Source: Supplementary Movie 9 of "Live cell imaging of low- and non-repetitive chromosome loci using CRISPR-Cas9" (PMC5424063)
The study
The authors label chosen genomic sites in living human cells with catalytically inactive Cas9 (dCas9), guided by single-guide RNAs (sgRNAs), and follow the position and dynamics of these sites.

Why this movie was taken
It is one of the fluorescence recovery after photobleaching (FRAP) recordings used to study how dCas9-sgRNA complexes bind their targets. A U2OS (human osteosarcoma) cell stably expressing dCas9-GFP was transduced with lentivirus carrying an sgRNA against telomeres. The single greyscale channel is dCas9-GFP; bright spots in the nucleus are reported as labelled telomeres, and dCas9-GFP not bound to a target can add diffuse signal. Spots inside the red ellipse are those photobleached with a focused 488 nm beam; the exact moment of the bleach is not stated. HiLo microscopy, single panel, 300 ms per frame, 100 frames; the printed clock runs from 0 to 30 s. Scale bar 6 µm.

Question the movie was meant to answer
How does the fluorescence of the targeted spots behave over time after photobleaching, compared with spots outside the ellipse?

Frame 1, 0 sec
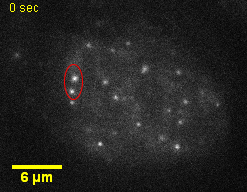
In this nucleus, dCas9-GFP is concentrated on the chromosome ends. Human telomeres are long arrays of TTAGGG repeats, so a single sgRNA can seat many dCas9-GFP molecules side by side and turn each telomere into a bright focus. dCas9 opens the DNA and pairs its guide with one strand but cannot cut, so the complex stays until it dissociates; in other work this binding is very long-lived.

About twenty foci stand out over a faint nuclear haze, which is probably unbound or searching dCas9-GFP plus out-of-focus signal. Their brightness differs widely. U2OS cells maintain telomeres by recombination (ALT), which leaves very uneven repeat lengths, so array size probably contributes, as do clustering and depth in the thin illuminated layer. That layer also explains why far fewer foci appear than the cell has telomeres.

The two telomeres in the ellipse are among the brightest, so they appear not to have been bleached yet; a dimmer one just outside is a close neighbour for comparison. Bleaching will destroy their GFP without necessarily removing the protein. Signal should then return only if dark complexes leave and fluorescent ones replace them, or if empty sites fill, so recovery will report exchange at the telomere.

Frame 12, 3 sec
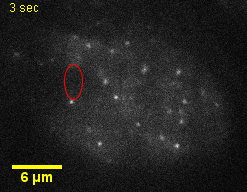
The two targeted telomeres have lost their GFP signal, and this is bleaching rather than dCas9 leaving the DNA. Both held their places and stayed bright for almost 3 s, then vanished together within a frame or two. Intense 488 nm light destroys the GFP chromophore, so the dCas9-sgRNA complexes probably still sit on the repeats, dark but occupying their sites.

The telomere just beyond the ellipse survives, as do the foci elsewhere in the nucleus, so the damage is local and not a loss of focus or a general release of dCas9. The haze in and just beside the ellipse is also darker, meaning the beam bleached unbound dCas9-GFP there too. Free complexes should diffuse back within seconds, though brief off-target DNA contacts could slow them. A returning haze would therefore report mobility, whereas returning foci would report binding of fluorescent complexes at the telomeres. Neither is visible yet, which is expected this soon after the bleach.

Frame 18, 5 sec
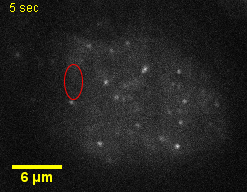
The two bleached telomeres show no sign of regaining dCas9-GFP about 2 s after the bleach, while the haze around them fills in. Just after the bleach, the haze inside the ellipse was about 60% as bright as in the rest of the nucleus; within 1-2 s it reaches about 80%, and the partly bleached strip toward the nuclear centre rises too. Flanking haze along the same nuclear edge does not brighten, so a depth shift is unlikely. Unbleached, unbound dCas9-GFP diffusing in is the best explanation. GFP recovering from a temporary dark state is less likely, because bound GFP hit by the same beam stays dark. Fluorescent complexes are therefore probably already reaching these telomeres, and the missing foci probably reflect sites still held by dark dCas9 rather than a lack of supply, although some of the returning protein may lack sgRNA.

The surviving telomere at the ellipse edge and one deeper in the nucleus dim and brighten from frame to frame while barely moving. Such reversible flicker probably comes from small vertical chromatin movements through the thin illuminated layer, so it should not be read as dCas9 unbinding and rebinding.

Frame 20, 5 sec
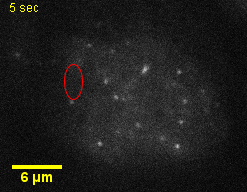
The bleached telomeres stay dark over this roughly 0.6 s, so no detectable fluorescent dCas9-GFP has replaced the bleached complexes. So short an interval excludes only very rapid exchange and cannot measure how long dCas9 stays bound.

The haze inside the ellipse darkens again, but so does the haze flanking it along the nuclear edge, where the beam was not aimed. The unbound dCas9-GFP that had refilled the ellipse is therefore probably still there, and this whole side of the nucleus has probably shifted slightly out of the illuminated layer.

Unbleached telomeres keep their places while their signals change independently: the neighbour at the ellipse edge fades, whereas one in the nuclear interior brightens and then partly dims. Opposite changes in the same nucleus argue against bleaching by the imaging light as the sole cause and fit small chromatin movements through the thin illuminated layer, plus noise. The brightest focus strengthens and keeps its elongated shape, perhaps because two telomeres lie side by side or one array is extended.

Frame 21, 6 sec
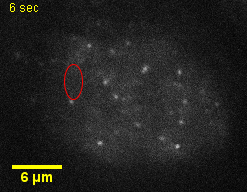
The bleached telomeres still recruit no detectable fluorescent dCas9-GFP about 3 s after the bleach: no focus has returned at either site. This extends the earlier result slightly and still fits dark complexes holding their repeats, but it cannot yet separate a residence time of several seconds from one of hours.

The neighbouring telomere at the ellipse edge, which had faded, is bright again in nearly the same place. A fade that reverses within about a second is neither lasting bleaching nor loss of dCas9, and probably reflects the telomere moving vertically within the thin illuminated layer, plus noise. Several other unbleached telomeres also brighten, while the brightest focus dims without clearly changing its elongated shape.

The haze inside the ellipse is back at the partly refilled level reached about 2 s after the bleach, and the haze beside it brightens too. This rebound therefore reflects the region returning to the illuminated layer, with the earlier inflow of unbound dCas9-GFP preserved.

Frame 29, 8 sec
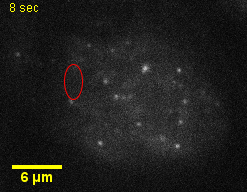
The bleached telomeres still show no returning dCas9-GFP focus about 5 s after the bleach, so most of their repeats have probably not exchanged dark complexes for fluorescent ones. The minimum holding time implied is still only seconds.

The haze inside the ellipse now stands out less from its surroundings, mainly because the nucleoplasm along this nuclear edge has dimmed. No further refilling is evident, so the inflow of unbound dCas9-GFP seen in the first 2 s appears to have levelled off. The neighbouring telomere at the ellipse edge fades again, as do several foci along the nearby upper edge, while the brightest focus intensifies. A shared change along one edge suggests that part of the nucleus may be tilting or shifting relative to the illuminated layer; dCas9 release would not explain the dimmer haze as well.

Unbleached telomeres move by about 0.2 µm at most, typical of chromatin confined by its surroundings. The brightest one keeps the same long axis as it brightens, so its changes look more like shifts in depth than a pair of telomeres separating.

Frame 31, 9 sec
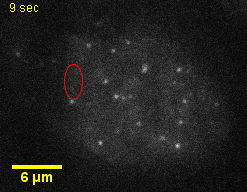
The bleached telomeres still carry no detectable fluorescent dCas9-GFP about 6 s after the bleach, so exchange there remains too slow or too slight to see.

The unbleached telomeres along the nearby upper edge regain the brightness they had lost, and the neighbour at the ellipse edge also strengthens, all in nearly the same places. Because the dimming reversed together within about a second, it supports the idea of that region moving in and out of the thin illuminated layer. Coordinated dCas9 release and rebinding is a less likely explanation. In the interior, a row of three telomeres also becomes more distinct, while the brightest focus dims but stays elongated along the same axis, which fits a change of depth rather than a change of orientation.

The haze lightens slightly both inside the ellipse and in the nucleoplasm beside it, so this change is probably also a depth shift. Unbound dCas9-GFP had already refilled the ellipse as far as it has so far, yet the telomeres there remain dark.

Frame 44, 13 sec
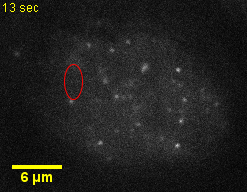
The bleached telomeres have still not regained a dCas9-GFP focus about 10 s after the bleach. Their neighbour at the ellipse edge stays visible throughout, so a general loss of focus there does not explain the missing signal. The haze in the ellipse stays at its partly refilled level, so unbound dCas9-GFP surrounds the bleached sites without building a focus. Dark complexes still holding their repeats remain the likeliest explanation, though 10 s is short beside the multi-hour residence times that a review reports for dCas9 in living cells (PMC12805899).

Several unbleached interior telomeres weaken over these 4 s, including the row of three and one near the lower nuclear edge, and they do not fully recover. Gradual bleaching by the imaging light may now contribute. It cannot be the whole cause, because one telomere on the far side of the nucleus brightens, and a faint focus beside it, already glimpsed at 7-9 s, shows more clearly for a few frames. That focus is more likely a telomere drifting within the illuminated layer than newly recruited dCas9. Lateral shifts remain about 0.2 µm or less, still consistent with confined chromatin.

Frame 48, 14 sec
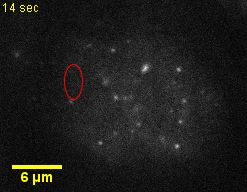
The bleached telomeres still show no returning dCas9-GFP about 11 s after the bleach, so replacement by fluorescent complexes remains undetectable.

The surrounding nucleus repeats the pattern seen near 8 s. The telomere at the ellipse edge first brightens, then fades together with two telomeres on the nearby upper edge and the haze along that side, while the brightest focus intensifies. Since the earlier dimming reversed, this is probably another small shift of that region relative to the thin illuminated layer, not dCas9 release. The ellipse interior darkens with it, so haze at this moment says nothing about inflow of unbound complexes.

The interior row of three telomeres partly reappears, fades and shows again within about a second. This flicker rides on a slower loss: its brightest member is now about a third dimmer than at the start, and telomeres near the lower nuclear edge have faded similarly, while the haze has lost only about a tenth. Gradual bleaching by the imaging light fits, because bound dCas9-GFP would stay in the illuminated layer and lose its GFP, whereas unbound protein mixes with the unlit remainder. Slow depth drift could add to it.

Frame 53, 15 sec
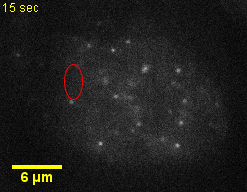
The bleached telomeres still carry no detectable fluorescent dCas9-GFP about 12 s after the bleach. Their neighbour just outside the ellipse regains brightness in this interval, so this part of the nucleus is again well placed in the illuminated layer, yet no focus returns at either bleached site. That favours dark complexes still occupying the repeats over the telomeres having drifted out of view.

Three telomeres along the nearby upper edge also sharpen, mostly in the last two or three frames, while the brightest focus in the interior dims and broadens. This reverses the pattern at 14 s, as happened between 8 and 9 s. The repeated opposite changes fit a small back-and-forth tilt or depth shift of the nucleus, perhaps driven by cytoskeletal forces, and are hard to explain by dCas9 release and rebinding. The haze inside the ellipse brightens along with the haze beside it, so it too follows depth here; it remains below the interior nucleoplasm, partly because the ellipse lies near the nuclear edge, and does not rise beyond the early refilling.

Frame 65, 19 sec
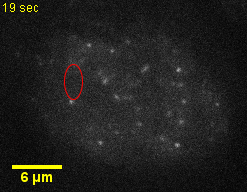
The bleached telomeres have still not regained a dCas9-GFP focus about 16 s after the bleach, so exchange of dark complexes for fluorescent ones remains undetectable. The neighbouring telomere is visible throughout and brighter by 19 s, and faint haze now extends past the ellipse toward the nuclear edge. This side of the nucleus is therefore probably better placed in the illuminated layer, making it less likely that the bleached telomeres have simply moved out of view. The haze lightens outside the ellipse at least as much as inside, so it does not show inflow of unbound dCas9-GFP.

In the interior nearest the ellipse, a diffuse patch sharpens over about 2 s into a compact telomere with a fainter partner beside it, and it stays sharp. The brightest focus meanwhile dims and narrows into a slanted streak, while one lower telomere weakens. Such opposite changes with little sideways movement fit a depth shift plus local chromatin motion better than dCas9 binding or release.

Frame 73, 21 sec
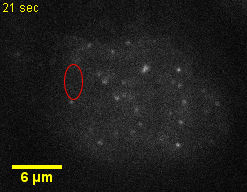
The bleached telomeres still show no returning dCas9-GFP about 18 s after the bleach, so dark complexes have probably kept their places on most of the repeats. This is a lower limit on binding time, not a measurement of it.

The unbleached telomeres shift in opposite directions again, as near 8 and 14 s. The brightest focus first fades to about half its usual strength while the neighbour at the ellipse edge is still bright. Near 20 s the neighbour and two telomeres along the upper edge dim briefly and recover, then fade by 21 s along with the haze on that side, as the brightest focus returns to full strength. Several faint interior foci also emerge by 21 s. Simultaneous losses at the edge and gains inside fit the nucleus shifting or tilting through the illuminated layer, bringing other telomeres into view; new dCas9 binding is less likely. The compact telomere and its partner near the ellipse, which had stayed sharp, now weaken too, so that sharpening was also temporary.

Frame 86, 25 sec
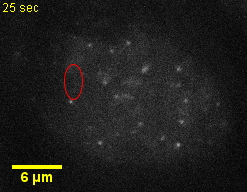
The bleached telomeres still show no returning dCas9-GFP about 22 s after the bleach. Their neighbour at the ellipse edge flickers, then ends bright and compact, so this part of the nucleus is again well placed in the illuminated layer. The haze inside the ellipse changes only slightly, together with the haze outside, and stays at its early refilled level. Unbound dCas9-GFP has therefore probably surrounded the bleached sites for about 20 s without restoring a focus, and dark complexes holding most of the repeats remain the likeliest explanation.

As the neighbour and one upper-edge telomere strengthen, the brightest focus dims, reversing the 21 s pattern. Another telomere just below that edge brightens and then weakens, however, so whole-nucleus tilt is not enough and local chromatin motion probably adds to it. One faint interior focus seen at 21 s disappears, as expected for a telomere drifting through the layer. Nearby, a diffuse patch becomes clearer, probably out-of-focus telomeres; dCas9-GFP in a nucleolus is another possibility.

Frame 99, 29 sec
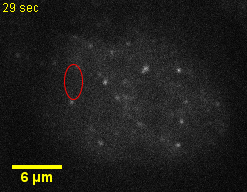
The bleached telomeres end this interval, about 26 s after the bleach, with no returning dCas9-GFP focus. If most complexes turned over every few seconds, some signal should have returned, because unbound dCas9-GFP refilled the surrounding haze within 1-2 s of the bleach and has stayed there. The bound dCas9 therefore probably stays for much longer than that, although how much of the unbound protein carries sgRNA is not shown and the true residence time cannot be measured here.

The neighbour at the ellipse edge dims but remains detectable in place, and the upper-edge telomeres fade, mostly after 27 s. Meanwhile the brightest focus strengthens, and the telomere nearest the ellipse sharpens again beside its faint partner. This is the same opposition as at 8, 14 and 21 s, fitting another depth shift plus local chromatin motion. The row of three and two lower telomeres are now at about half their starting brightness after a steady decline, to which imaging bleaching probably contributes. The diffuse interior patch largely fades, which fits out-of-focus telomeres slightly better than a stable nucleolus.

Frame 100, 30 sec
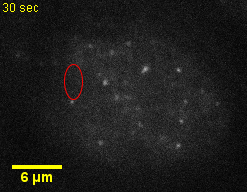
The bleached telomeres reach the end of the recording, about 27 s after the bleach, without a detectable dCas9-GFP focus, while their neighbour just outside the ellipse remains visible and looks slightly more compact. Unbleached telomeres elsewhere also keep their places, and their small changes in brightness over this last second are no larger than the earlier flicker. The brightest focus remains a slanted, elongated body, again fitting an extended array or close telomere pair.

Over the whole movie, targeted telomeres lose their signal and regain less than about 5% of it, whereas the others fluctuate and persist, most of them fading slowly. The haze around the bleached sites refilled within 1-2 s and stayed, so a local shortage of dCas9-GFP is unlikely. The likeliest explanation is that dark dCas9-sgRNA complexes still occupy most of the repeats. How much of the unbound protein carries sgRNA is unknown. The movie therefore supports binding that outlasts tens of seconds, but a residence time would need a much longer recording.

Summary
Telomeres carry long TTAGGG arrays, so one sgRNA seats many dCas9-GFP molecules on each chromosome end and makes it a bright focus. At 0 s about twenty foci stand above a faint haze, probably unbound dCas9-GFP plus out-of-focus signal. At about 3 s the bleach extinguishes GFP at the two targeted telomeres between consecutive frames, 0.3 s apart; the neighbour just outside the ellipse survives. Within 1-2 s the bleached haze rises from about 60% to about 80% of the level elsewhere in the nucleus and then levels off, as unbound dCas9-GFP diffuses in. No focus returns by 30 s, about 27 s after the bleach, so most dark complexes probably kept their sites.

Unbleached telomeres flicker reversibly and mostly shift by only 0.1-0.4 µm, as expected of confined chromatin moving through a thin illuminated layer. Telomeres along the edge near the ellipse and the brightest interior focus often change oppositely (near 8, 14, 21 and 29 s), suggesting small depth shifts or tilts. Most unbleached telomeres also fade slowly, typically by about 40%, while the haze loses about a quarter. Imaging bleaching of bound, slowly exchanging dCas9 probably contributes, as may depth drift.

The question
Targeted telomeres lose their signal at about 3 s and show no visible recovery, whereas telomeres outside the ellipse fluctuate but persist. The movie answers this clearly: both targets are bright at 0 s and absent at 6, 13, 21 and 30 s, while the immediate neighbour is visible in all five frames, arguing against a general loss of focus. Measured recovery is below about 5% of the starting signal.

It answers the underlying binding question better than the foci alone suggest. Free dCas9-GFP came back within seconds and the foci did not, so lack of local protein is unlikely. If those molecules carry sgRNA and can bind freed sites, so little recovery implies occupancy of at least several minutes, consistent with the multi-hour residence a review reports (PMC12805899). Two bleached foci over 27 s still cannot give a residence time, and rebinding of dark complexes within the array would lengthen the apparent one.

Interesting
1. Edge telomeres and the brightest interior focus repeatedly change in opposite directions, and the haze along that edge follows the edge telomeres. The nucleus may rock under cytoskeletal forces; stage or focus drift is an alternative. Sure of the pattern, unsure of the cause. Test: fast volumetric imaging with fixed beads and a lamina marker, with and without actin or microtubule inhibitors.

2. The brightest focus stays about 1.5 times longer than wide, along the same axis throughout, whereas two other bright foci are round; its frame-to-frame shape changes are hardly beyond noise. It could be one extended array or telomeres clustered as in ALT, perhaps in a PML body. Low confidence. Test: super-resolution telomere FISH with PML staining, and comparison with a telomerase-positive line.

3. A faint focus lies well outside the nuclear haze throughout, nearly still and losing about half its signal, as many telomeres do; several fainter ones lie between it and the nucleus. They could be telomeres in a micronucleus or neighbouring nucleus, extrachromosomal telomeric DNA (known in U2OS nuclei, PMC4344523), or dCas9-GFP aggregates. Sure they are there, unsure what they are. Test: DNA and lamin staining, telomere FISH, and a non-targeting sgRNA.

